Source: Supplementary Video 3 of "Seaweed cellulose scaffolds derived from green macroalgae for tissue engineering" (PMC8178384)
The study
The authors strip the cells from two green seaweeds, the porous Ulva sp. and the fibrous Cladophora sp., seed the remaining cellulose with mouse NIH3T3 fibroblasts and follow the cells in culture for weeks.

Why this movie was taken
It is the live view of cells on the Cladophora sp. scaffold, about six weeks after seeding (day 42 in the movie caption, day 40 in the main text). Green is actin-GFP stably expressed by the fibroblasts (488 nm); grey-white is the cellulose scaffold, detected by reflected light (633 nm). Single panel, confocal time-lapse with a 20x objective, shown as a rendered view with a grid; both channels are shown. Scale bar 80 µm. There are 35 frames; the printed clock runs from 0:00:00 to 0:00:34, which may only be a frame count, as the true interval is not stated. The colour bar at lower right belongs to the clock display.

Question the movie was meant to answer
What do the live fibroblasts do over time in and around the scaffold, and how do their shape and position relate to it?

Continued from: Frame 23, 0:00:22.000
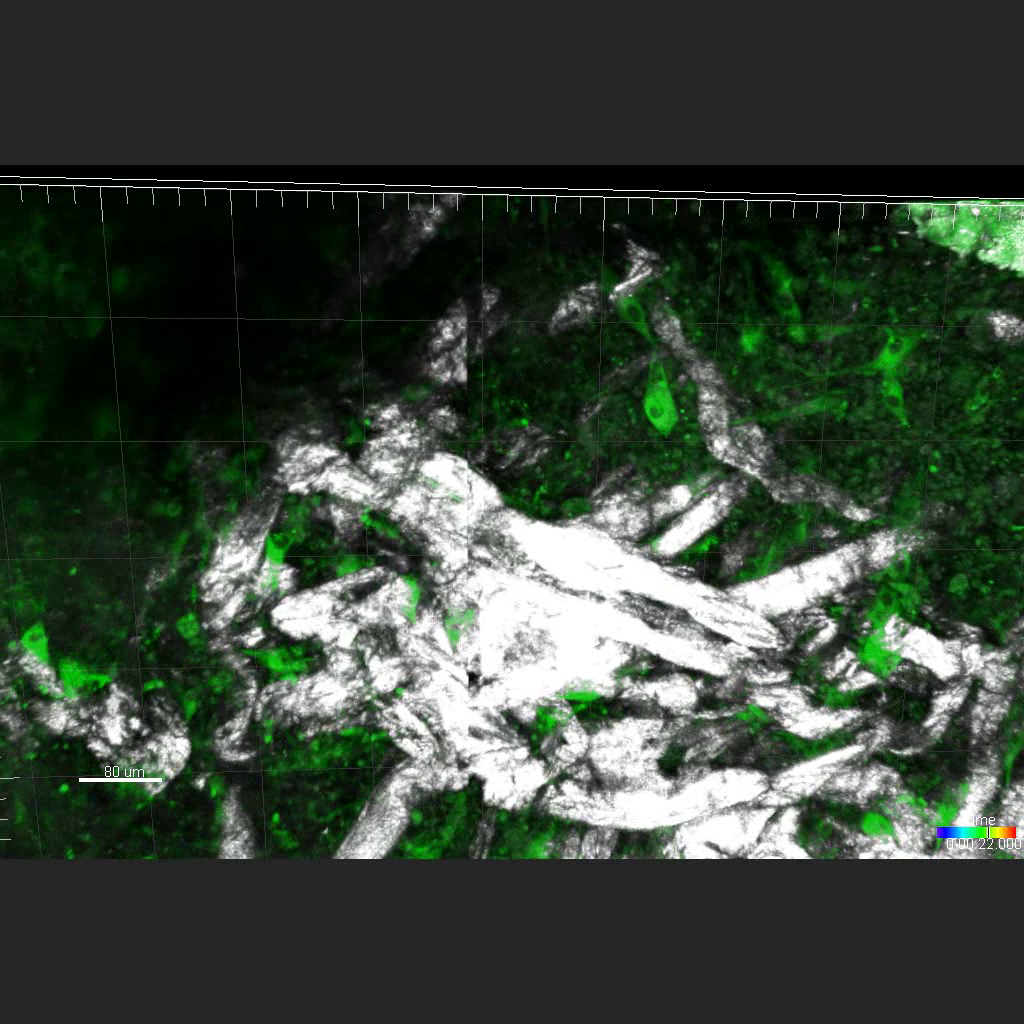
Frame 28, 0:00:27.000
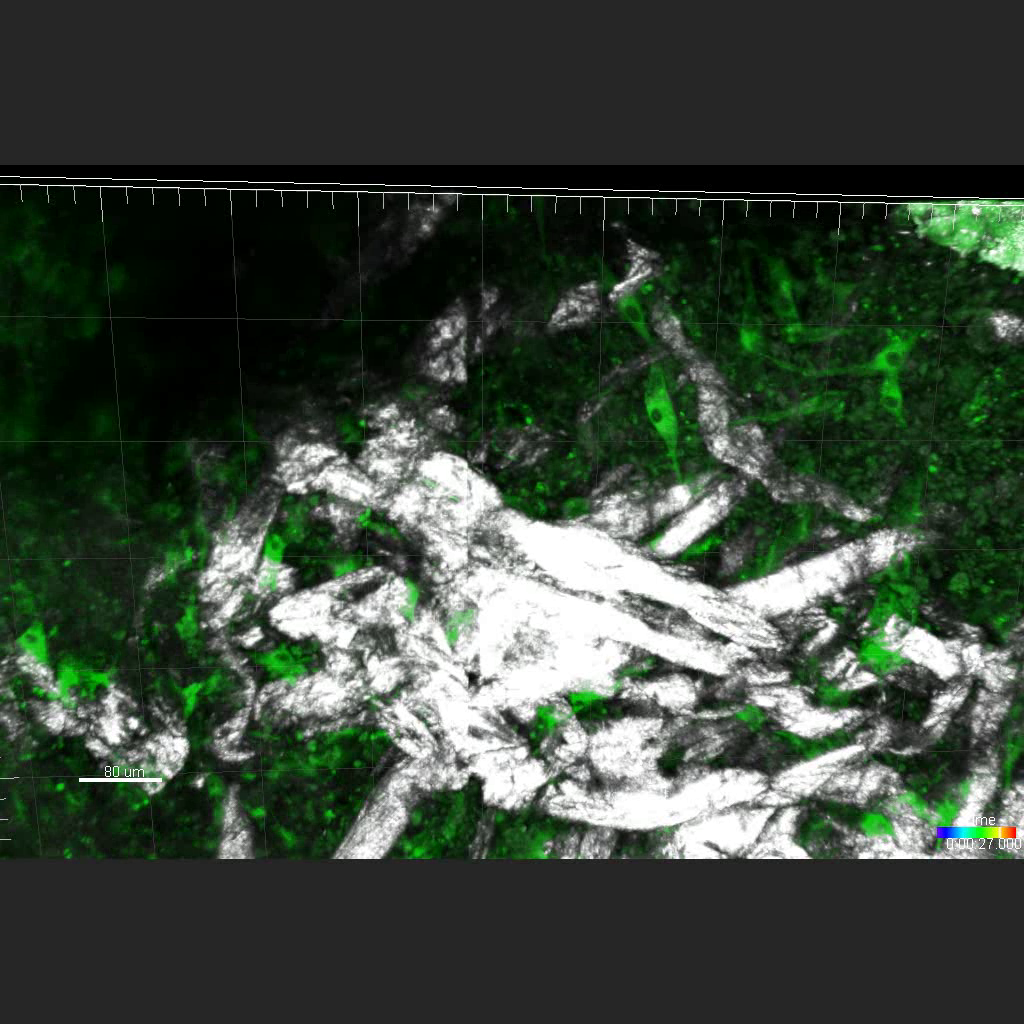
The fibroblast in the open gap turns from a teardrop into a bipolar spindle, sending a slender process from its broad end toward the mat. The process starts as a short stub, lengthens over the next few frames and reaches a filament end. The visible cell grows from about 80 to roughly 115 µm; in the actin-only view of the same recording, the arm runs on across the filament end, for about 135 µm in all. Actin probably pushed out this arm, and tension between the two ends may be slimming the body. The supposed nucleus barely moves, so this is extension without translocation so far. Cellulose nearby changes little, so focus alone is an unlikely cause.

Farther from the mat, the branch sent out by the touching pair's upper cell now meets the compact cell across the gap, forming a continuous actin strand of roughly 120 µm. It may be a cell contact, and part of it may come from the second cell.

Along the mat's outer edge, a compact ringed cell becomes ragged and elongated, perhaps spreading. Beside the outlying fragment, changing actin shapes give way to a larger, branched body, making a living cell more plausible than debris there. Cells in the mat pockets stay put but aren't static: the actin-only view shows one beneath a filament widening an arm toward its neighbour, and another against a filament end pushing out a stout process.

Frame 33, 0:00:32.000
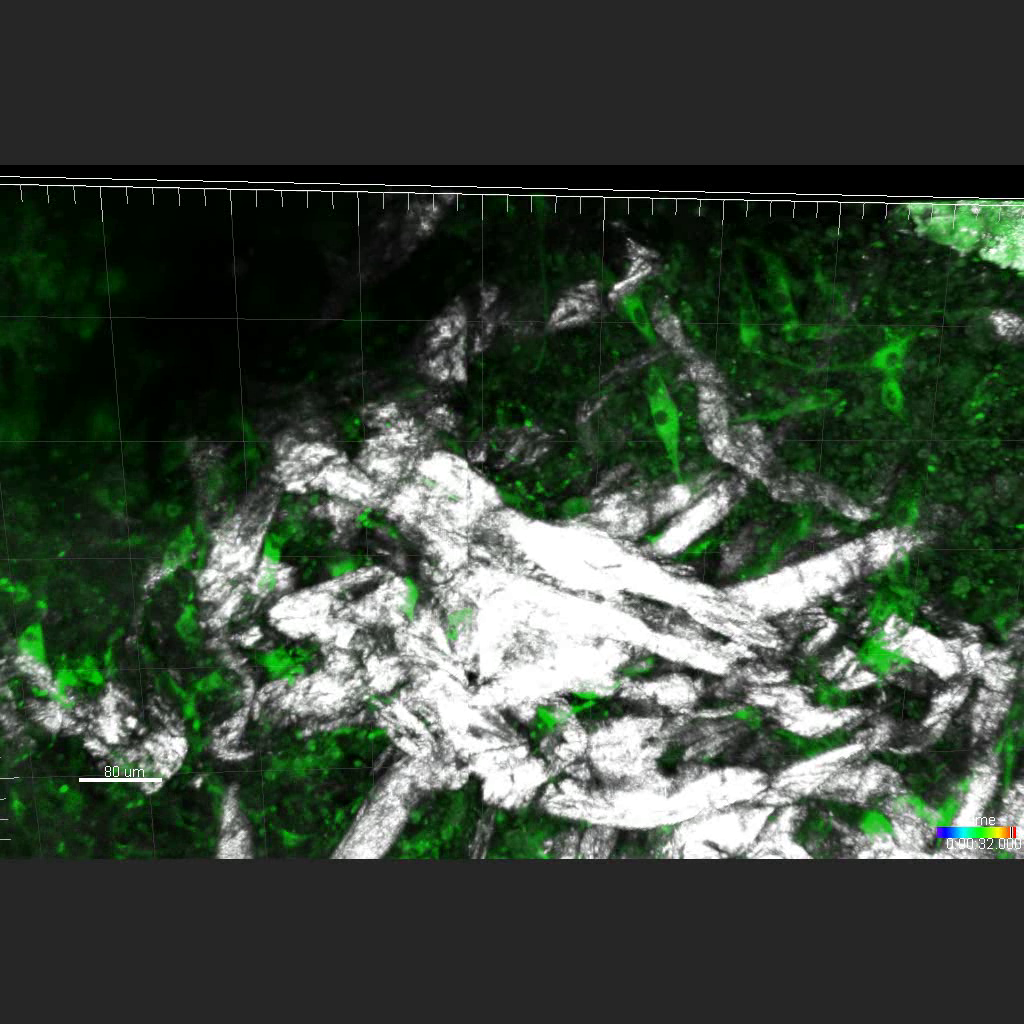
The fibroblast in the open gap keeps its new bipolar form. Its process toward the mat still runs onto the filament end, and the visible length stays close to 115 µm. In the actin-only view, its tip splays into a few fine fingers where it crosses the cellulose. This fits an arm that is probing or holding there and may bear tension, though adhesions aren't labelled. The supposed nucleus shifts by only about 5 µm, mostly sideways, so the cell has stretched without clearly advancing.

Farther from the mat, the lower cell of the touching pair shortens its tail and rounds around an actin-poor centre, suggesting withdrawal, while the actin strand joining its upper partner to the compact cell across the gap persists. Between the outlying fragment and the mat, the branched body shows longer arms, one reaching toward the mat, which strengthens the living-cell reading. At the mat's outer edge, the ragged cell looks more compact again, so the spreading I suggested wasn't sustained, while an actin patch above it broadens as strands there also brighten, so depth may contribute.

The cellulose stays in place and cells in its pockets remain lodged, so movement is mainly local reshaping among anchored cells.

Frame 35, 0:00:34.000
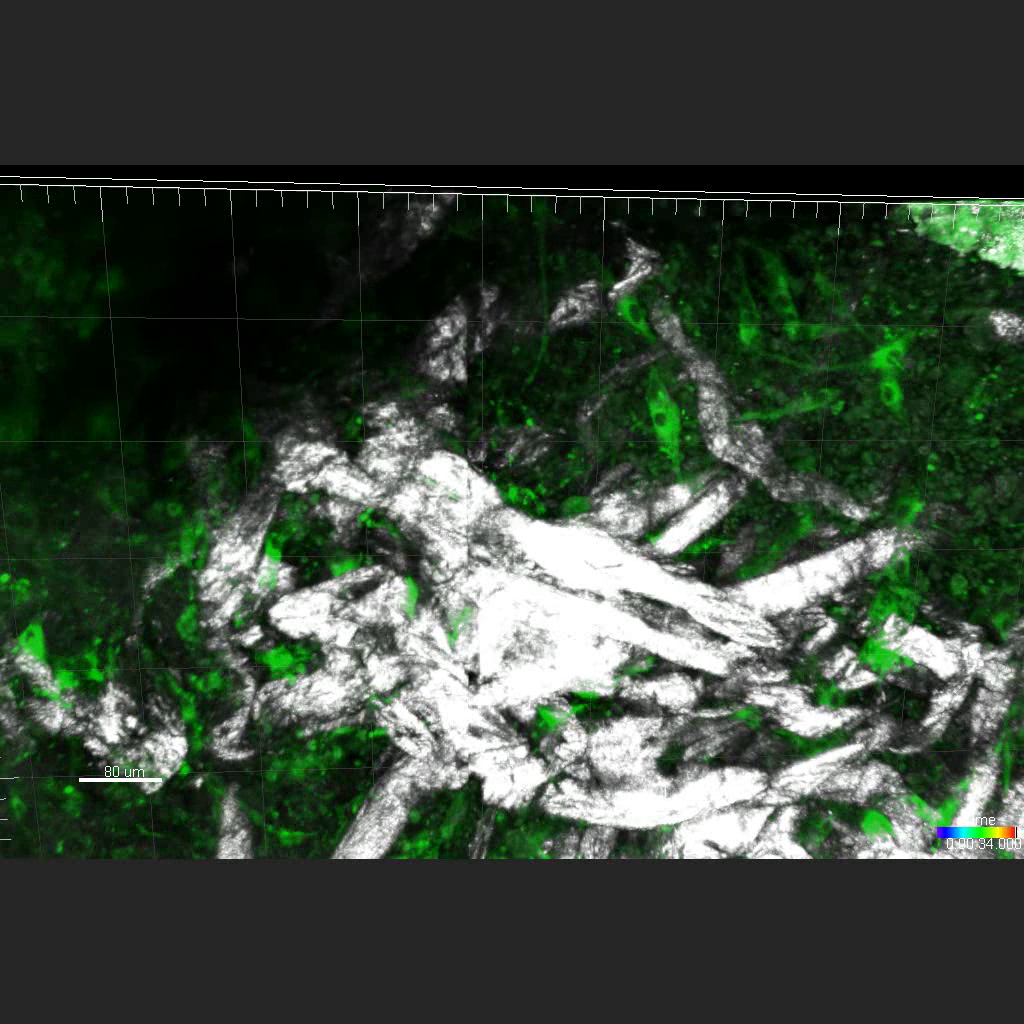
The fibroblasts finish the movie still anchored and still reshaping. In the open gap, the slender arm still reaches the filament end, fainter at its tip, and the visible cell stays close to 115 µm. Near the body the arm thickens, and a tuft of short side spikes appears on it, so actin is still building small protrusions there. The arm's persistence, while cellulose around its tip stays steady, supports a lasting contact with the filament, though the adhesion itself can't be seen. Its supposed nucleus stays put and remains actin-poor, whereas the upper cell of the touching pair gains a band of actin across its centre. The strand from that cell to the compact cell across the gap is still there.

Between the outlying fragment and the mat, the branched body draws into a narrower strand along the gap, with its side arm less distinct. On the fragment, a broad actin patch breaks into smaller pieces, perhaps retraction or a different depth.

Overall, the movie supports persistent, locally dynamic cells whose positions the scaffold may constrain, but shows no clear migration or hauling of cellulose.

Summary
Actin-GFP fibroblasts persist on, between and beneath decellularized Cladophora filaments about six weeks after seeding. They probably grip adsorbed protein or their own matrix, while actin extends protrusions and actomyosin tension draws them back. Cells lodged in mat pockets kept their places from 0:00 to 0:34, though the actin-only view of the same recording shows some of them extending arms. Most of the change in imaged depth came by about 0:04, with a smaller step near 0:16, so the earliest shape changes are the least reliable. By 0:07, an apparent single spindle in the open gap resolved into probably two neighbouring cells. The lower one shortened from about 85 to 65 µm between 0:12 and 0:17 and returned to about 80 µm by 0:22. By 0:27 it had extended an arm onto a filament end, with about 115 µm visible and about 135 µm in the actin-only view, and kept it to 0:34. Its probable nucleus moved about 10 µm toward the mat between 0:17 and 0:22, then little. Farther from the mat, another cell grew a process from 0:07 on, which by 0:27 met a neighbour as an actin strand roughly 120 µm long. The clock may only count frames, so rates are unknown.

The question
The movie answers this partly. The fibroblasts mostly stay put while changing shape locally, and none clearly migrates or drags cellulose. Visible pocket cells are compact or irregular and lie against filament walls (0:00, 0:12, 0:34), whereas several cells in open gaps are slender or branched (0:27, 0:34). The clearest remodelling is the gap cell's change from teardrop to bipolar spindle and the growth of the long process between cells. This suggests that local geometry and available anchorage influence shape, but alignment with filaments isn't consistent. Adhesions aren't labelled. Saturated cellulose signal masks cells here, so some compact shapes are only the exposed parts of larger cells. Division, survival rate and speed can't be judged.

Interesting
First, the gap cell shortened, then lengthened with its nucleus following, then extended an arm while the nucleus stayed almost still. It may probe for anchorage without committing to migrate. Confidence is good for the arm, moderate for the shortening, which happened while the cellulose was nearly steady. Timed z-stacks with nuclear and paxillin reporters, plus myosin inhibition, would test this.

Second, a fibroblast away from the mat built a long process that forked, met another cell by 0:27 and stayed joined to 0:34. It could be a new cell contact or two processes meeting. Confidence in growth is moderate, since much of it came while the cellulose changed little; whether the membranes join is unknown. Volumetric imaging with membrane and cadherin labels would separate these.

Third, a dense clump away from the main mat has strong signal in both channels and stays in place throughout. It could be a crowded multicellular colony on a fragment, or cellulose with autofluorescence or bleed-through. Confidence that it is cellular is low. DNA and viability stains, spectral imaging and an unseeded scaffold would decide.

